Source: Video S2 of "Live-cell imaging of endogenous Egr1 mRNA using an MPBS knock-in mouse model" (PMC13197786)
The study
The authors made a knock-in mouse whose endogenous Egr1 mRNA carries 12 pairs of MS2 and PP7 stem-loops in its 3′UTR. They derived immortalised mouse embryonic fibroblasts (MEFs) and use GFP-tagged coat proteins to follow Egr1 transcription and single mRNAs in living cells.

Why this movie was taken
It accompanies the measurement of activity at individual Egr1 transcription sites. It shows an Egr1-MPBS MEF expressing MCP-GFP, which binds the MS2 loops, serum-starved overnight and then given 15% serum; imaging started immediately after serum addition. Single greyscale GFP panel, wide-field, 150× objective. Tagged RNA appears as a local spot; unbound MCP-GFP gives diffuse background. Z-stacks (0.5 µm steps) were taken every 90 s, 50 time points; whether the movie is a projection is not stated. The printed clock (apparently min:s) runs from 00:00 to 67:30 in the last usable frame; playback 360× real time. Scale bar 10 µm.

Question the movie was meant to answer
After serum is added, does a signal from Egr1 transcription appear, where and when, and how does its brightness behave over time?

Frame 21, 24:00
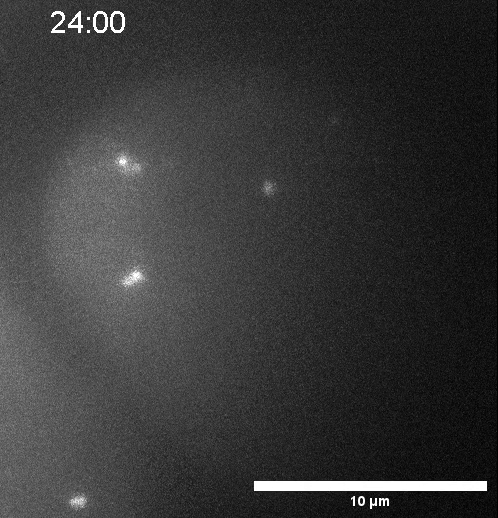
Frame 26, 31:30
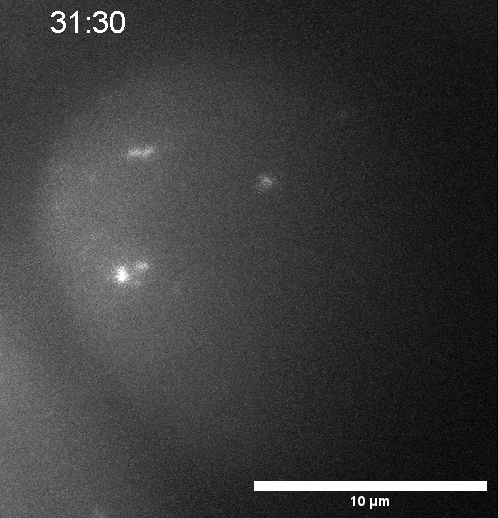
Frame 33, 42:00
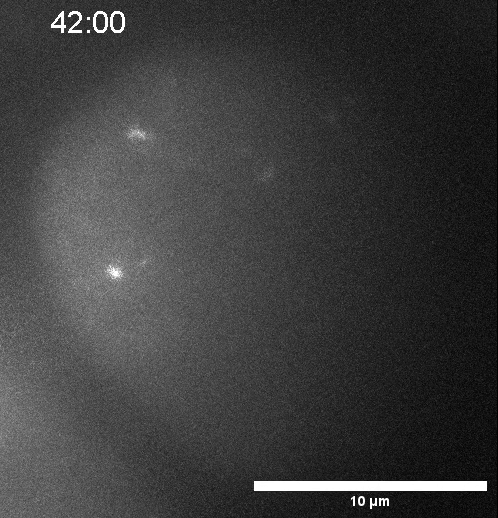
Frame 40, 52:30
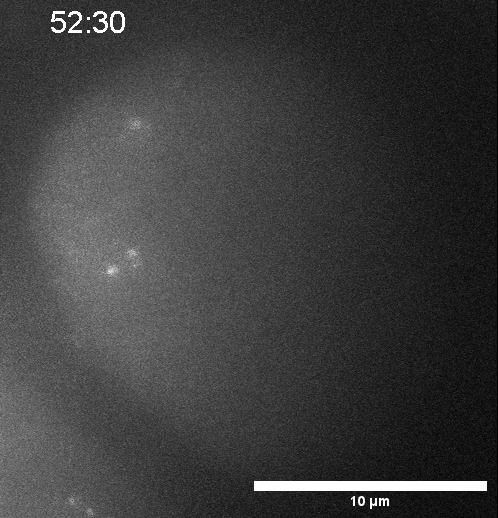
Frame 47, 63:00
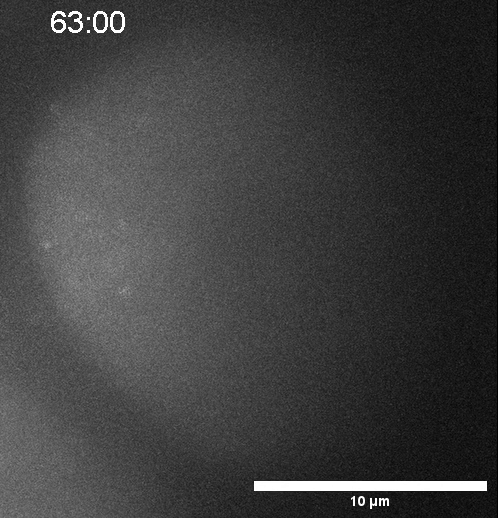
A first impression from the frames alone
Two linked Egr1 copies fire out of phase, and their dominance nearly evens out again. Seen: the locus resolves into two lobes at 25:30 (frame 22). One stays compact and very bright through 39:00-42:00 while the other shrinks to a speck. After 45:00 the speck recovers at nearly the same relative place, and by 52:30 the two are close to equal. Both then fade, the dominant lobe briefly brightening at 54:00. Established: serum signalling is shared by the whole nucleus and MCP-GFP reports loop-bearing RNA. Inference: two copies so close together share the signal, the nuclear neighbourhood and nearly the same focus, so their opposite courses point to copy-autonomous (promoter or chromatin) control. If they are replicated sisters, this is a natural internal control for intrinsic bursting of an immediate-early gene after serum.

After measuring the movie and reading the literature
Twin Egr1 spots diverge, then partly re-balance
In one serum-stimulated mouse fibroblast, one of two clearly double Egr1 transcription spots became lopsided, with one half fading and partly recovering beside its brighter twin, while the other double spot stayed balanced.

What cannot be tested here comes first. No DNA label shows that the two lobes are two gene copies, no cycle marker shows that they are sisters, and no z-stack excludes depth. The one internal repeat went against a general rule: of two well-resolved doublets in this single cell, one diverges and one does not.

The diverging one is the late site. It appears about 16:30 as one dominant spot; a second lobe is secure from 21:00 and matches it only at 25:30. My earlier statement that the lobes switch on together is therefore withdrawn. By 27:00 they are over 1.1 µm apart. The lower-left lobe then stays near 20,000 units (a lower bound, since it is clipped) while its partner falls from 15,000 to 5,100 by 39-40.5 min. Both decline. From 45-46.5 to 49.5-52.5 min the weak lobe rises from 2,800 to 6,600 with the strong lobe flat at 9,000; that stretch is almost unclipped. The strong lobe's share runs 0.57, 0.85, 0.57, 0.73. 'Out of phase' overstates it: the correlation is +0.65 overall and about zero after 42:00, which means uncoupled on a shared decay.

The counter-example is the upper-left site: double in 22 of 23 frames, 0.56 µm apart, brighter lobe a median 54% (one frame 72%), although its total more than halves and recovers. Its axis swings between frames, so it may be a moving or unresolved object, and exchanges could be hidden. It still gives no support to copy-autonomous firing.

Is the weak lobe stray RNA? In Video S1, companions of four sites hold a direction for at most four frames; here one partner holds for 19, with 22 of 22 frames occupied. That favours an anchored source. Yet at its dimmest it equals a loose speck, and its early broad form may include released RNA. It does not broaden as it dims, which speaks against defocus. S1 sites also sometimes fit as close doubles, so doubling alone does not prove replication, and 1.3 µm is wide for sisters.

The authors report differing dynamics among four sites, not within one; their plotted trace from this cell best matches the upper-left site, and Fig. S2 pools sites. Unequal sister doublets of CCND1 are known. What remains is one live trace of one pair at an endogenous serum-induced gene: a modest new case of a known kind, with its cause untested.

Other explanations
1. B is, wholly or for part of the time, RNA released from A and lingering beside it: about 25%. For: B's dimmest frames match loose specks; S1 companions reach filter response 45-63; B appears to move from 0.5 to 1.1-1.2 µm away in one 90 s step; the other doublet does not diverge. Against: S1 companions occur in 10-22 of 41 frames with longest stable run 2-4 frames and direction R 0.18-0.60, versus 22 of 22, 19 frames, R 0.93 here; B starts nearly as bright as A and recovers at the same vector.
2. Depth change of one lobe: about 12%. For: z-stacks unavailable; whether the movie is a projection is unstated, although Methods say analysis used Z-projection. Against: no broadening when dim; steady background.
3. Neighbouring homologues or an extra aneuploid copy: about 8%. For: wide spacing. Against: lobes emerge about 0.5 µm apart at one late site. Needs DNA FISH.
4. Saturation, bleaching, stage motion: rejected for the late recovery. Clipping is 0-1 pixel then, bleaching cannot restore B, and doublet axes differ between loci in one frame. For the upper-left doublet, whose axis swings up to 90° between frames with near-equal lobes, movement during the stack is not excluded, which also weakens it as a counter-example.

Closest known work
Nearest: PMC6238621 (opened), MS2-tagged CCND1 in HEK293. Same: doublets read as sister genes after replication, unequal nascent RNA between them, no link to their distance, live movies of duplicated genes. Differs: integrated transgene, mostly fixed-cell counts, strong inequality mainly under TSA, no serum response; no within-pair time course in the passages read. Left as new: one live within-pair trace at an endogenous serum-induced gene.
PMC4801054 (opened): Oct4/Nanog copies uncorrelated in G1 (r 0.05, 0.07) and less active after replication; fixed cells, homologues not sisters.
PMC6504890 (opened): sister loci cycle between unresolved and partly resolved over minutes in G2; DNA arrays, no transcription.
PMC10425840 (opened): sisters resolve in G2 by loop extrusion; no bursting.
PMC13197786 (source): dynamics differ among four sites. PMC12000877 (abstract only): burst frequency per copy halves after replication.

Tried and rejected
Shared switch-on of the two lobes: not supported. Divergence as a rule: against, the upper-left doublet stays balanced in 22 fitted frames; lobe identity cannot be followed there because its axis swings, so hidden exchanges are possible. Strict anti-phase: rejected. Neighbours more alike than distant loci: not supported; A also correlates 0.84 with the upper-left locus through common decay. 'S1 sites are single': corrected; they fit as double in 10, 11, 6 and 4 of 21 frames, mostly at 0.3-0.4 µm, near the fit's limit, so the contrast holds only for wide, persistent partners. Noise-skew test of projection: inconclusive. Little 2013 could not be opened.

